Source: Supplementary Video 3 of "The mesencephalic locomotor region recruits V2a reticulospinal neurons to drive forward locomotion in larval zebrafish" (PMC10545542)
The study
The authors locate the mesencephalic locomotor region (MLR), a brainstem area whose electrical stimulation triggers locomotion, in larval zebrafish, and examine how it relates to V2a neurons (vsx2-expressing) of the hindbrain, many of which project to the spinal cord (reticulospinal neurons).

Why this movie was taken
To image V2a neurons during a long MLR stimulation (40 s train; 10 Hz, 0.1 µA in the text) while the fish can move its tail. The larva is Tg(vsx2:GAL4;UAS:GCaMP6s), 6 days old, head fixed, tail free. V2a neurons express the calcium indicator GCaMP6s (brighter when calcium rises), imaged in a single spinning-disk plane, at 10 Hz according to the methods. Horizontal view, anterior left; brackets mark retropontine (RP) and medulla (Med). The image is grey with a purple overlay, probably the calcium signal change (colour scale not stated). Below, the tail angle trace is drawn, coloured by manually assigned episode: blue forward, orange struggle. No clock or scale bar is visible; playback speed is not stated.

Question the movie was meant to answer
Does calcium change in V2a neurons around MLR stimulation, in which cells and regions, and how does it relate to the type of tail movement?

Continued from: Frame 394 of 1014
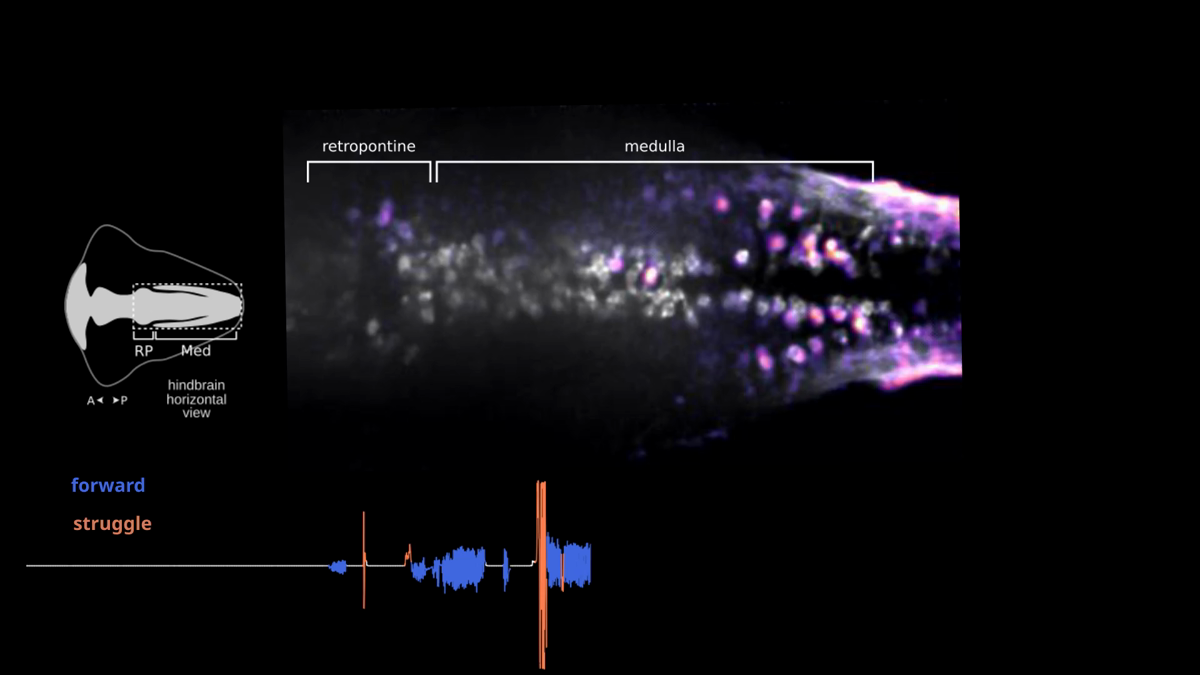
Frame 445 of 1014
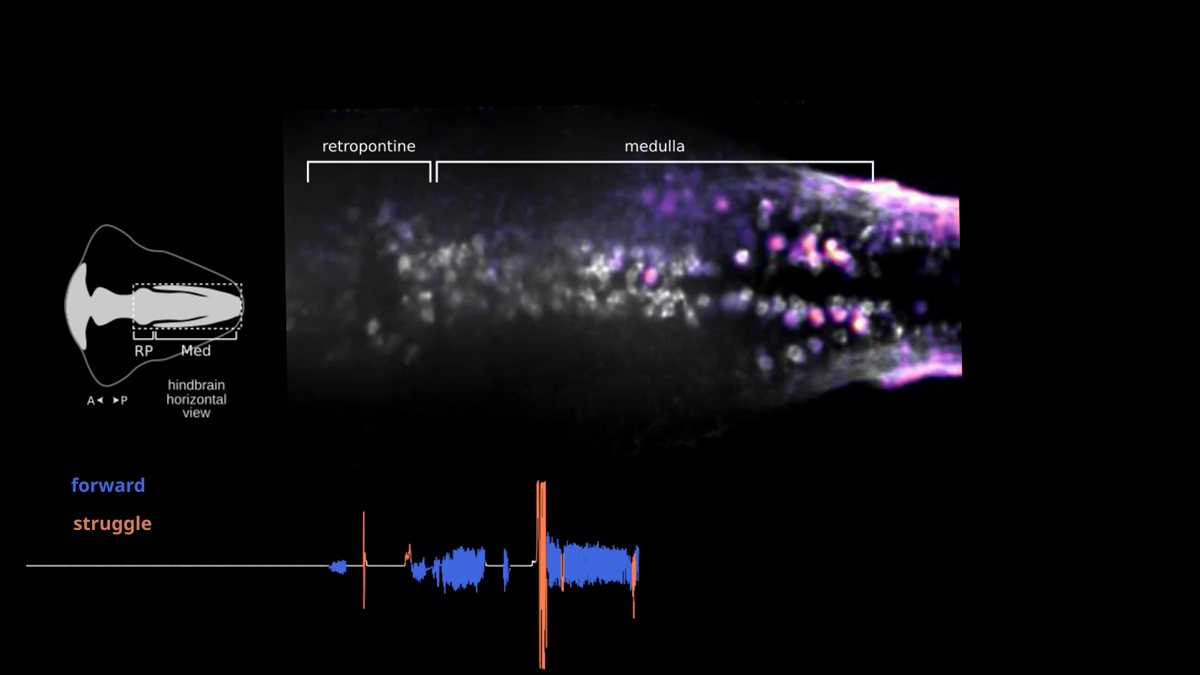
The larva sustains forward swimming for most of the interval, then makes a brief, mainly one-sided struggle as V2a signal rises on one side of the medulla. During the swimming, medial caudal cells on both sides hold their calcium while the lateral cells fade further, especially the large soma opposite the row, and the retropontine signal nearly disappears. This prolonged divergence strengthens the case for a medial pool that keeps firing during swimming and a lateral pool that does not.

With the struggle, cells of the lateral row brighten again on that side only, while those opposite keep fading. The more rostral ones sit in diffuse haze that displacement or a focus shift could produce, but the more caudal ones stand out from a dark surround, one of them roughly doubling, which supports real calcium entry. The one-sided rise fits an asymmetric bend command. The medial pool shows no matching jump. A mid-medullary cell near the midline, which had dimmed while swimming continued, also rebrightens, so my last note was wrong to link its activity to swimming.

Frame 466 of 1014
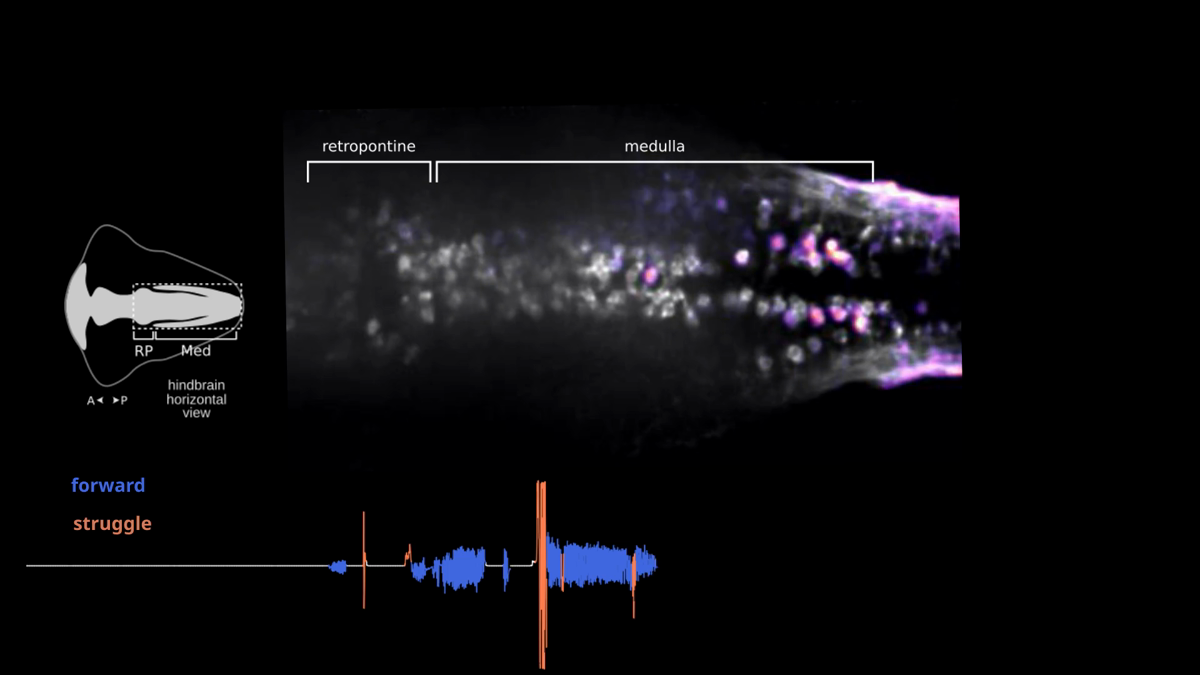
The larva returns to forward swimming after the brief struggle, but with smaller bends that taper by the end, while the medial caudal V2a pool loses little calcium. Cells on the side opposite the row hold their signal, and a few on the row's side dim only slightly. Weaker bends could reflect less V2a firing that GCaMP6s has not yet reported, or reduced drive elsewhere, such as in spinal circuits; this interval cannot separate the two.

On the row's side the mid-medullary haze mostly clears and flickers as it does so, which fits a displacement or focus component. The discrete row somata fade more smoothly, the more caudal ones to about half their struggle level, and the clearest stays visible in place. Their signal was therefore probably a real, modest calcium rise with haze added, and an asymmetric bend command remains possible. The mid-medullary cell near the midline stays sharply marked, so its rebrightening probably reflects real calcium entry too, perhaps linked to the struggle or renewed swimming. The retropontine cells remain essentially quiet.

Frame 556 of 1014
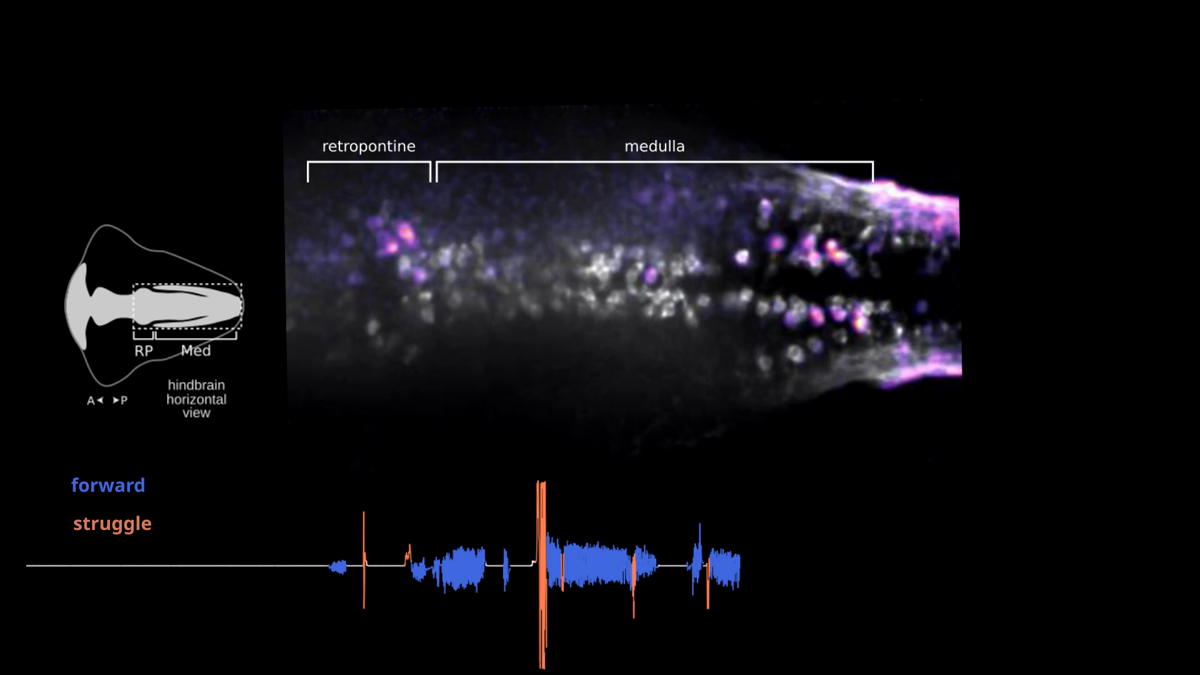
The medial caudal V2a pool switches off and on again with swimming. When the tail stops, these cells fade on both sides through the pause, along with the lateral bands. They brighten again gradually once forward swimming is sustained, with many of the same somata returning. This supports the earlier inference that their held signal needed continued spiking, and it fits a pool whose excitation sustains forward swimming.

Between these phases the larva makes a short forward bout with some large bends, then a brief one-sided struggle in the same direction as the last one. Again only the row's side responds: one lateral soma jumps from baseline to strong signal within a few images, with dark surroundings, then fades over the following swim, while the lateral cells opposite stay unmarked. This is probably real calcium entry, and it repeats the one-sided pattern, although the haze more rostrally may be displacement.

Two retropontine cells nearer the midline than the struggle-associated one brighten while the tail is still, and more strongly during the later swimming, so their activity is not tied to struggling. Diffuse background also rises there, so focus may add to the later gain. The mid-medullary cell near the midline fades overall, with only a small recovery late in the swimming.

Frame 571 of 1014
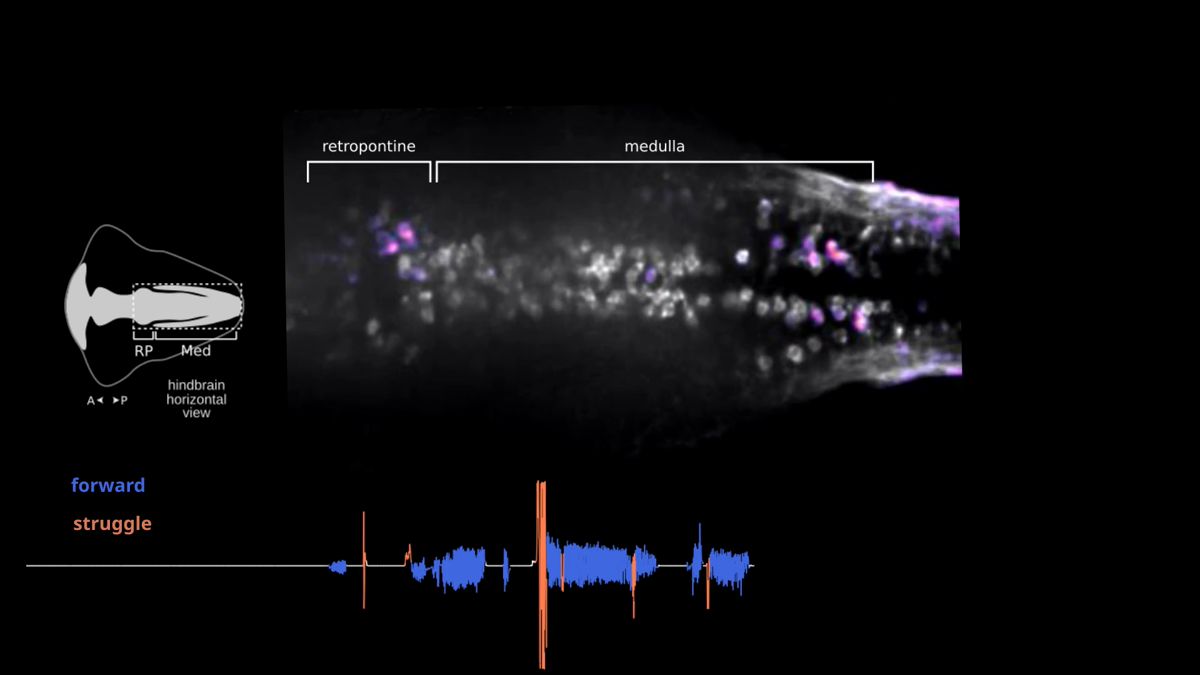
The larva stops swimming, and the medial caudal V2a pool only begins to lose calcium. While the forward bout lasts, these cells hold their signal on both sides with little net change. Once the trace goes flat, several dim slightly, yet the same somata remain clearly marked. The pause is still very short, so this residual signal probably reflects slow calcium clearance and GCaMP unbinding, and it cannot show whether firing stopped just before, with, or after the last bend.

The lateral bands dim more abruptly than these somata when the tail becomes still, so displacement during swimming probably supplied part of their signal. The diffuse haze around the retropontine cells and lateral mid-medulla comes and goes during the bout and is gone at rest, which also points to movement or focus. The discrete retropontine somata dim but outlast it, supporting real calcium entry there, although the haze probably exaggerated their earlier rise.

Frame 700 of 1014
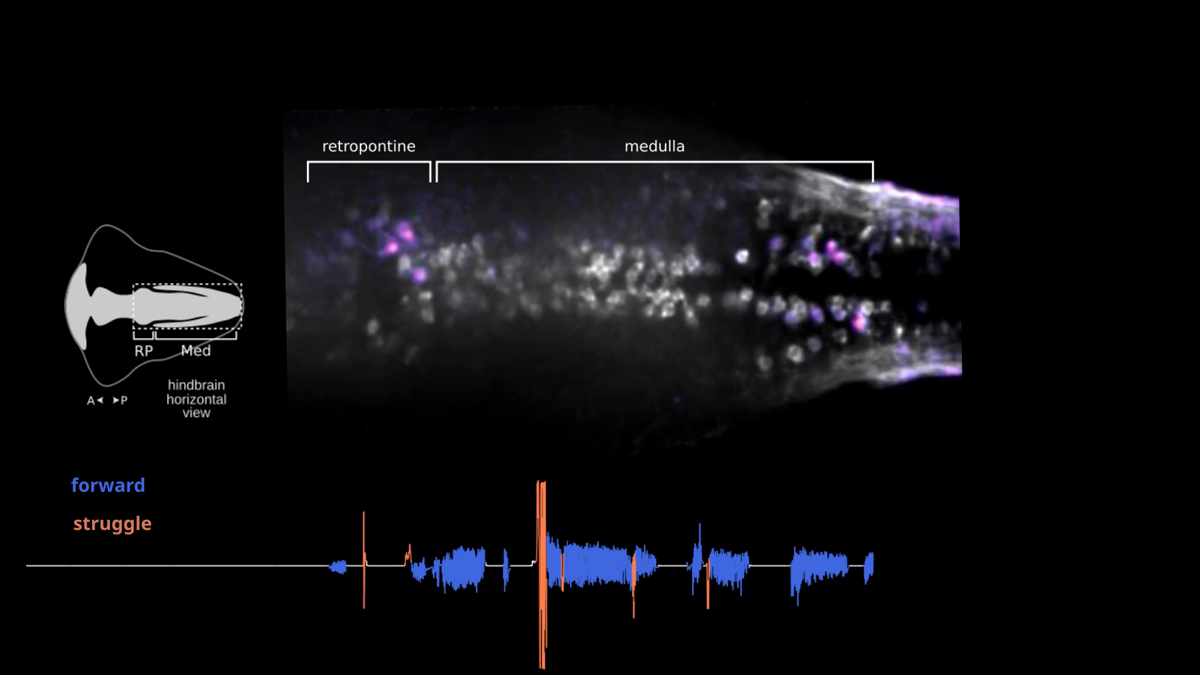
The medial caudal V2a pool completes another off-on cycle with forward swimming. During the pause it fades on both sides, nearly to baseline, and the tail then restarts while its calcium is still low. Many of the same somata brighten over the bout and remain strongly marked just after it ends, as expected if GCaMP6s sums spikes over many beats and clears slowly. They are slightly dimmer as a second bout begins after a short pause, probably before new firing outweighs that decay.

The bout opens with large bends biased to one side, then tapers. Lateral somata on the row's side show only a faint, brief rise, partly haze, and those opposite stay unmarked. Large bends within forward swimming therefore recruit lateral cells little.

The two more medial retropontine cells dim at rest and brighten with swimming, and a third soma nearby, caudal to them, is clearly marked. Haze returns nearby, so displacement may contribute, but these cells stayed weak during the long earlier bout, so their coupling to swimming is inconsistent. The struggle-associated retropontine cell stays quiet. The mid-medullary cell near the midline fades and does not return.

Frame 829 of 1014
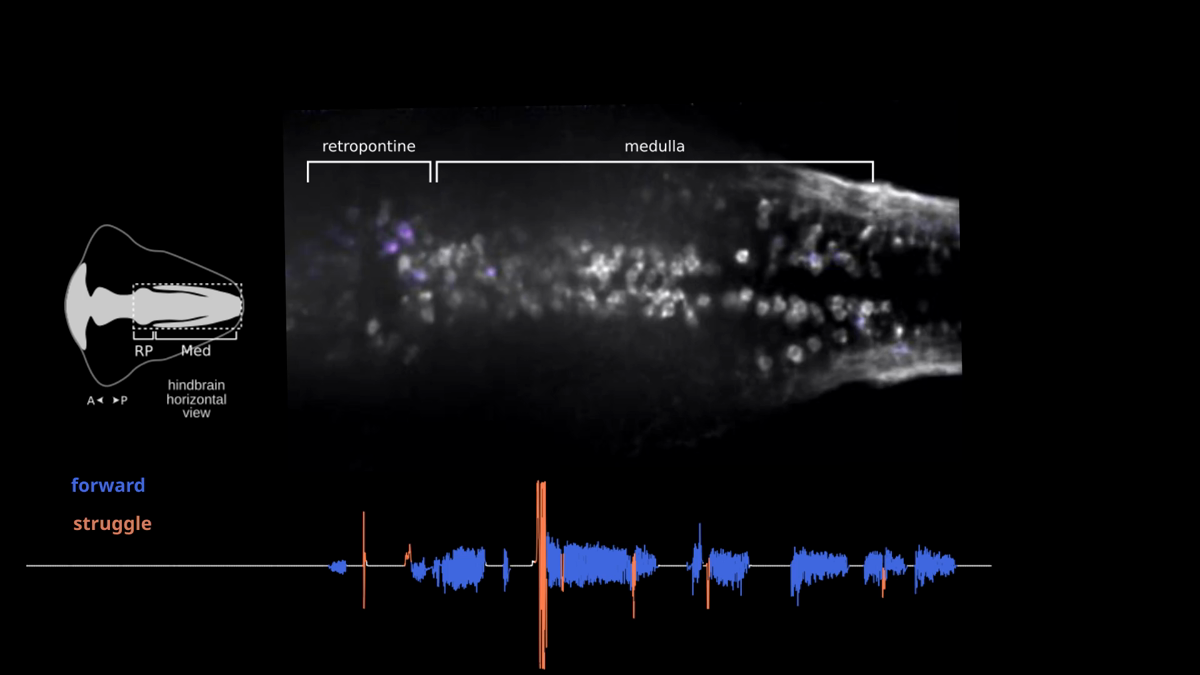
The medial caudal V2a pool stays active across two closely spaced forward bouts, then switches off as the larva falls still. A brief pause between the bouts leaves these cells clearly marked on both sides, since GCaMP6s clears too slowly to drop far. The second bout tapers and stops, and over the longer pause the same somata fade nearly to baseline, along with the lateral bands. This is another cycle of the swimming-linked pattern. Whether MLR stimulation has ended cannot be told, because it is not marked.

A short, small, one-sided struggle interrupts the first bout. Mid-medullary haze reappears on the row's side, and within it the most rostral row cell brightens weakly, while the lateral cells opposite stay unmarked. This again suggests that most lateral cells need a stronger or longer struggle.

The more medial retropontine cells dim around this struggle, recover, and now outlast the medial pool at rest, so their activity or clearance differs. A rostral medullary cell near the midline becomes marked late in swimming and persists weakly. It lies much nearer the retropontine border than the mid-medullary cell followed earlier, which stays unmarked, so these are different cells.

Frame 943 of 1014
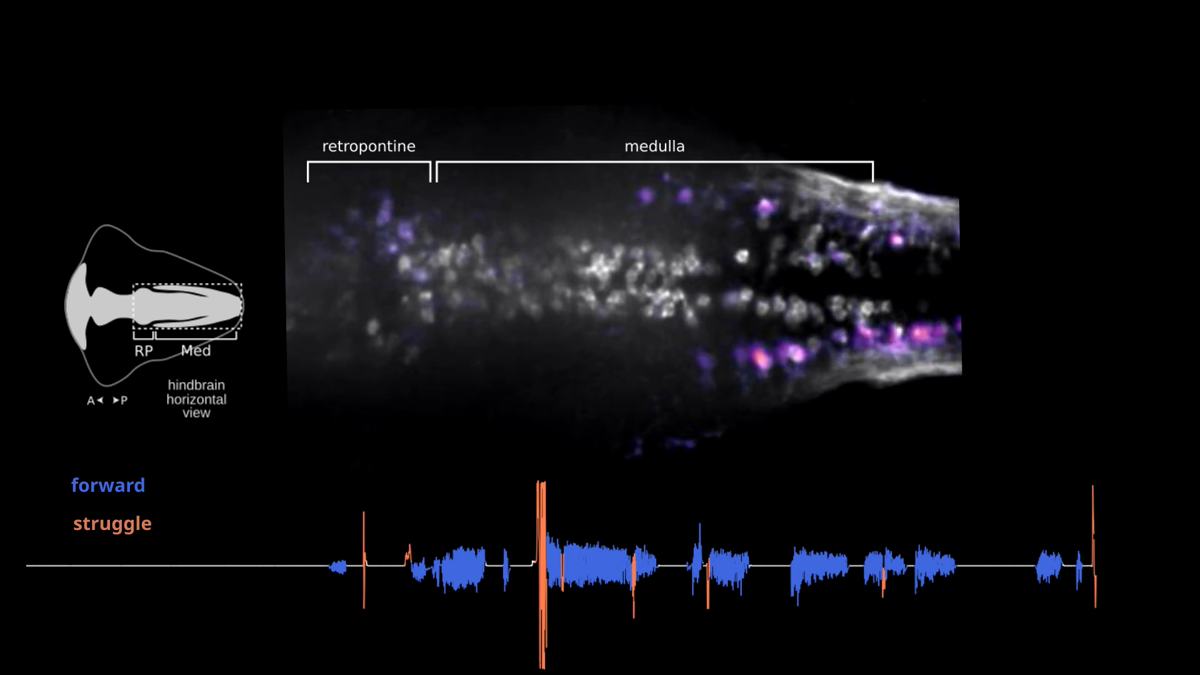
The V2a network switches from its forward-swimming pool to its struggle pool. The medial caudal cells finish fading during the rest, brighten on both sides over a short forward bout, and dim again once the tail stops, with a very brief second bout not reversing that decline.

The larva then makes a single strong struggle, bending far to one side and less to the other. Row-side lateral cells begin to brighten about an image or two before the tail swings. Lateral somata then light up on both sides, most strongly opposite the row, where two cells and a merged caudal group lie where the large struggle marked them. The medial cells keep fading, so a general calcium rise is unlikely. Signal at the lateral margin opposite the row overlies a faint labelled structure present from the start, so it probably comes from expressing cells or processes there. The discrete somata are sharp and in place, which supports real recruitment.

Because this struggle is brief, my suggestion that duration might matter weakens; bend strength or direction within a struggle is probably more important. The retropontine cell that was bright around the first two large struggles is only starting to brighten.

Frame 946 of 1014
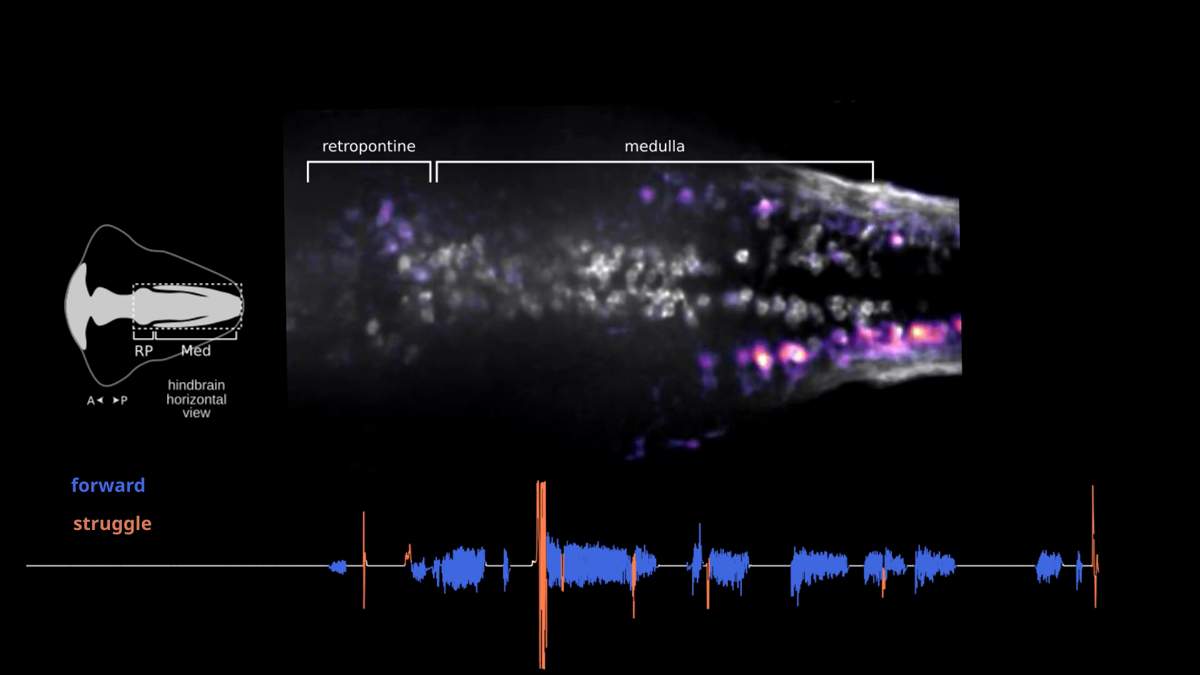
The struggle is subsiding, yet calcium in the lateral V2a pool is still climbing, almost entirely on the side opposite the row. The tail is down to small deflections near rest, while the two discrete somata and the merged caudal group there brighten sharply, and neighbouring weakly marked cells gain modestly. As after the large struggle, this probably reflects GCaMP6s catching up with spikes fired during the strong bends, though some continued firing is possible.

Lateral somata on the row's side barely change, so recruitment is now clearly unequal. This struggle was also lopsided, with its larger swing opposite in direction to the two earlier one-sided struggles that marked only the row, whereas the large one swung far both ways and marked both sides strongly. An asymmetric V2a command is therefore more plausible. In earlier zebrafish work, V2a cells were recruited with strong struggle-like activity on their own side (PMC6449084). These few events in one fish do not establish it. The somata brighten in place, which supports real calcium entry. Medial forward-swimming cells show no new rise, and the retropontine cell gains only a little.

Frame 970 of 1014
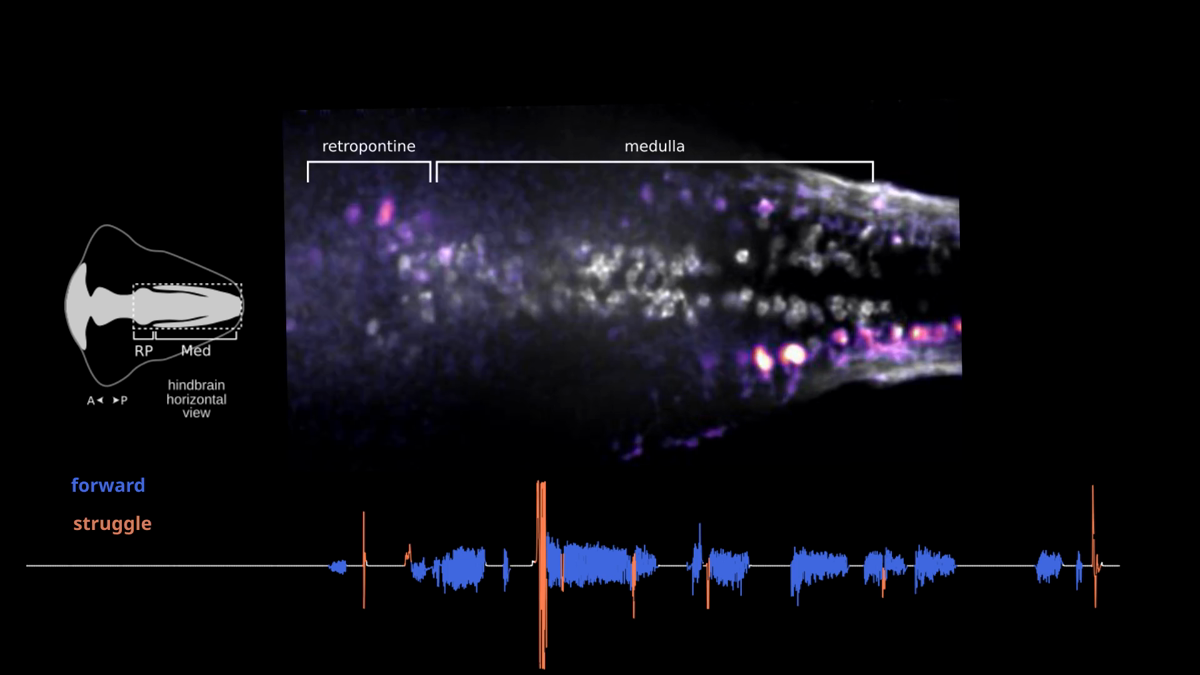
The struggle has ended and the V2a network changes in opposite directions: lateral caudal medullary cells pass their peak while a few rostral cells gain calcium with the tail almost still. Opposite the row, the two large lateral somata brighten briefly, then hold and begin to shrink, and the merged caudal group fades sooner, probably through calcium clearance after the burst. Row-side lateral cells change little, and the medial forward-swimming pool stays essentially unmarked.

Meanwhile the struggle-associated retropontine soma on the row's side brightens steadily, and its more rostral neighbour follows. This same pair was marked around the first two large struggles, so their activity now accompanies all three, although the first rise came before its struggle and this one builds mostly after. It may be slow drive around struggling rather than the command for each bend. A rostral medullary cell near the midline, barely marked until now, also brightens. Diffuse signal rises there too, especially at the end, so focus may contribute, but the somata gain even while the haze subsides. Signal over the labelled structure at the lateral margin persists at rest, so ongoing tail motion cannot be its source.

